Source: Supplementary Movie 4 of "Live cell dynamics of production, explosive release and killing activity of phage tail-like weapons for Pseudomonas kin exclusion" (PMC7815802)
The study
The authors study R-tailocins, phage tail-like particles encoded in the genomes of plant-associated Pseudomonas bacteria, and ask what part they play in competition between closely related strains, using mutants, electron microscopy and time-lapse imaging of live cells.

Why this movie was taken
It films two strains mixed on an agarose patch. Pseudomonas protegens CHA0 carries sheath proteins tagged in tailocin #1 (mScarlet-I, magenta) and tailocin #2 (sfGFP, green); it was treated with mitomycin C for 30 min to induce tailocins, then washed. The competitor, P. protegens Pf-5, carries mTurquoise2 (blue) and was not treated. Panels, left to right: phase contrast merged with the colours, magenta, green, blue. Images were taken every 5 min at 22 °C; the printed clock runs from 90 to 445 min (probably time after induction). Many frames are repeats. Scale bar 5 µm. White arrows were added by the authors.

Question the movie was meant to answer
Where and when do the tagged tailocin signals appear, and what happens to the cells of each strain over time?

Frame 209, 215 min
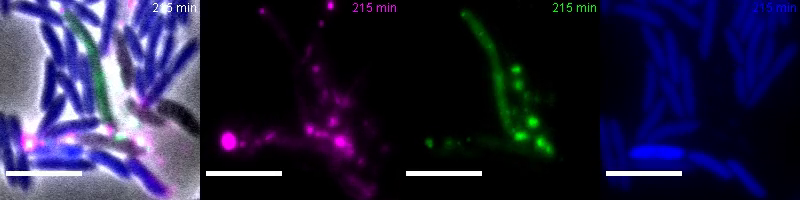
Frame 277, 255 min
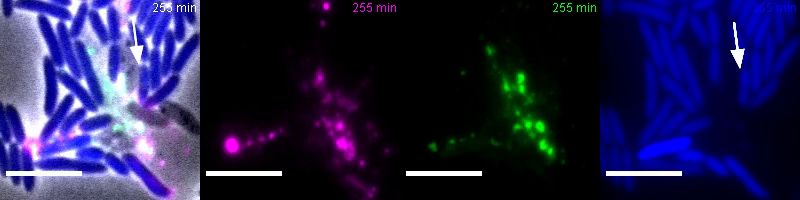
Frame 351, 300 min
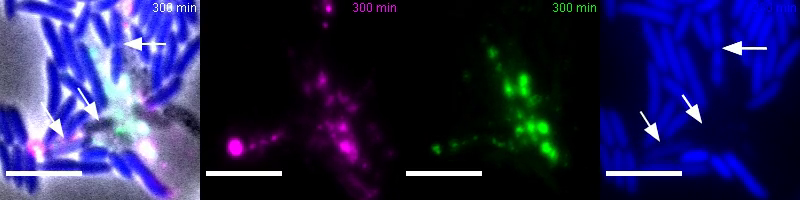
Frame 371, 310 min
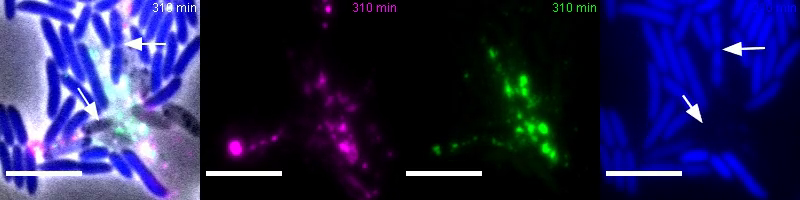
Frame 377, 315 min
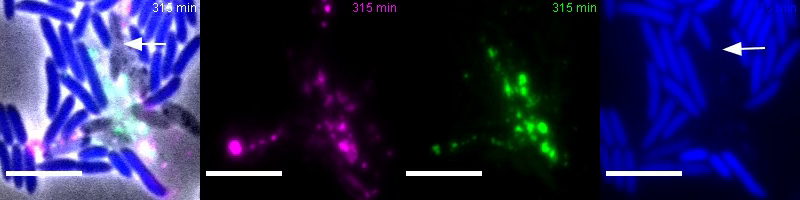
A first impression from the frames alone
The Pf-5 leak wave may be timed by the last, weakly labelled CHA0 bursts rather than by the first bright pair. Seen: the bright first pair bursts at 160-165 min and no Pf-5 cell loses mTurquoise2 for over 100 min. The last two CHA0 cells fail at about 240-255 min, and Pf-5 leaks start at 270-275 and end at 310-315 min, about 25-75 min later. The short and the brightest victims lie against the rounded weak producer, and the upper victims lie near the long ghost. The delay from the last bursts is close to the 25-80 min seen in the companion film with untagged tailocin #1, so the apparent long delay may be a wrong choice of starting event. Inference: cells with little visible tagged sheath may release more working particles, while bright cells hold mostly inactive clusters. Against it: rods on the other flank of the long ghost survive, and dose from all bursts adds up.

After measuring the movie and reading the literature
Victims stop growing long before they leak
The rival bacteria leak after the last weakly labelled attackers burst, but growth in the field had already stalled before those bursts, and one of the four victims nearly stopped growing when the first bright pair burst, so leak time alone does not show which burst killed which cell.

Which attacker burst killed which rival? The reader saw Pf-5 cells leak soon after the last two, weakly labelled CHA0 cells fail, and proposed that these late bursts set the timing.

The test this needs, death against every burst over many fields, cannot be run on one field per movie. What can be tested is whether the victims were still growing when the late bursts came. The answer goes against the reader.

The dates hold: four victims leak at 275, 295, 300 and 315 min, and the last CHA0 cells go at 240-255. The list of bursts was incomplete. An upper cell goes at 200 and another becomes a ghost at 215-225; the upper-right victim lies nearest that ghost.

One of the four victims, the brightest, elongates at 0.57 px/min until 165 min and at 0.04 px/min over the next 20, just after the bright pair bursts beside it. It leaks about 125 min later. The other three were not tracked singly; their clusters and the whole field stall at about 225-230, still before the late bursts. The late bursts may have added a final dose, but cannot have caused the stall.

Untagged particles give one clean example. In Movie 9's lower colony Pf-5 area stops rising in the interval when a touching CHA0 cell bursts, and leaks follow 25-60 min later. The other colonies are less clean: the right one slows gradually, the top one was slowing earlier, and in Movie 10 growth slows before the visible burst. The tailocin #2-only control keeps growing.

The second tagged movie also argues against potent dim producers. Weakly labelled CHA0 cells touching Pf-5 become ghosts at about 185-205 while Pf-5 keeps growing; growth stops as the brightest producers go, and the one marked leak comes at 285. That ghosting may not be explosive release.

Results against my own reading: the bright pair slowed only one cell, while its touching sister kept growing and divided; the slowed cell later crept from 51 to 57 px, partly in saturated frames; survivors stalled with victims; and both tagged movies stalled at the same clock time. A pad-wide cause therefore remains about as likely as tailocins for the field-wide stall.

Seen: order of burst, slowing and leak. Inferred: that tailocin #1 causes the slowing. The nearest opened paper (PMC12694933) already states that R-pyocins depolarise and kill at once, so arrest before leak is expected. The source text, Fig. 5 and the supplement passages read give no such timing; Supplementary Fig. 4 was not viewed.

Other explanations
(1) Reader's reading, late weak bursts time the deaths. For: V2 and V4 lie near the late lyses, and 20-75 min delays resemble Movies 9/10 (about 25-70 min). Against: V1 (1 of 4) slowed at 165; the field stalled before 240; V3 is nearer an earlier burst. In Movie 5, weakly labelled CHA0 touching Pf-5 become ghosts at about 185-205 while Pf-5 area rises 2104 (190) to 3236 (225); growth stops as the bright producers go (215->220, 225->230), and the only marked leak is at 280->285. About 0.1 as sole timer; about 0.3 as a contributing final dose for V2 or V4, which these data cannot exclude.

(2) The 200-225 bursts time V3 and V4: fits distance and the stall; about 0.4.

(3) A pad-wide stall (nutrient, light) unrelated to tailocins. For: Movies 4 and 5 stall at the same clock time and survivors stall too. Against: Movie 11 grows on in denser patches; in Movie 9 CHA0 keep expanding by eye (not measured). These are different fields and possibly different pads. About 0.45.

(4) V1 slowed for its own reasons (already brighter and wider, mechanically confined, or ready to divide but blocked). Against: the break comes within one or two frames of the burst. About 0.25.

(5) Leak set by mechanical disruption when the swollen CHA0 cell collapses: cannot explain V3 or V4; about 0.05.

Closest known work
Nearest: PMC12694933 (R-pyocin primer; opened by passages) states that one R-pyocin depolarises the membrane at once and stops ATP production, which predicts arrest before leak; P. aeruginosa, no single-cell timing in the passages. Left as new: the arrest-to-leak interval seen for one Pf-5 cell (about 125 min, tagged particles) and one colony (25-60 min, untagged).
PMC7815802 (source; opened by passages): same movies and killing near bursts; no timing analysis found.
PMC9213528 (same laboratory, tailocin #1 receptor on Pf-5; opened by keyword passages): same strains and particle; no live arrest or leak timing in those passages.
PMC8092213 (tailocin persistence, P. syringae) and PMC4834629 (explosive lysis): abstracts only, not opened.

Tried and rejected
Assigning bursts from leak delay alone: rejected, since at least five CHA0 losses precede the leaks and distances overlap. V1 length after 240 merges with neighbours. The V4 tip tracker jumps after 225, so no single-cell arrest time for V4; V2 and V3 were not tracked singly. The Movie 5 victim ROI was misplaced and read zero; the leak was taken from the area drop and zoomed frames. V1 brightness saturates after about 210. Median Pf-5 brightness also rises in the Movie 11 control, more weakly, so brightening is not used as a mark of a hit. Colony areas after darkening are threshold noise. Not run: many-field test of distance and delay, dose per burst, tracking of survivors.

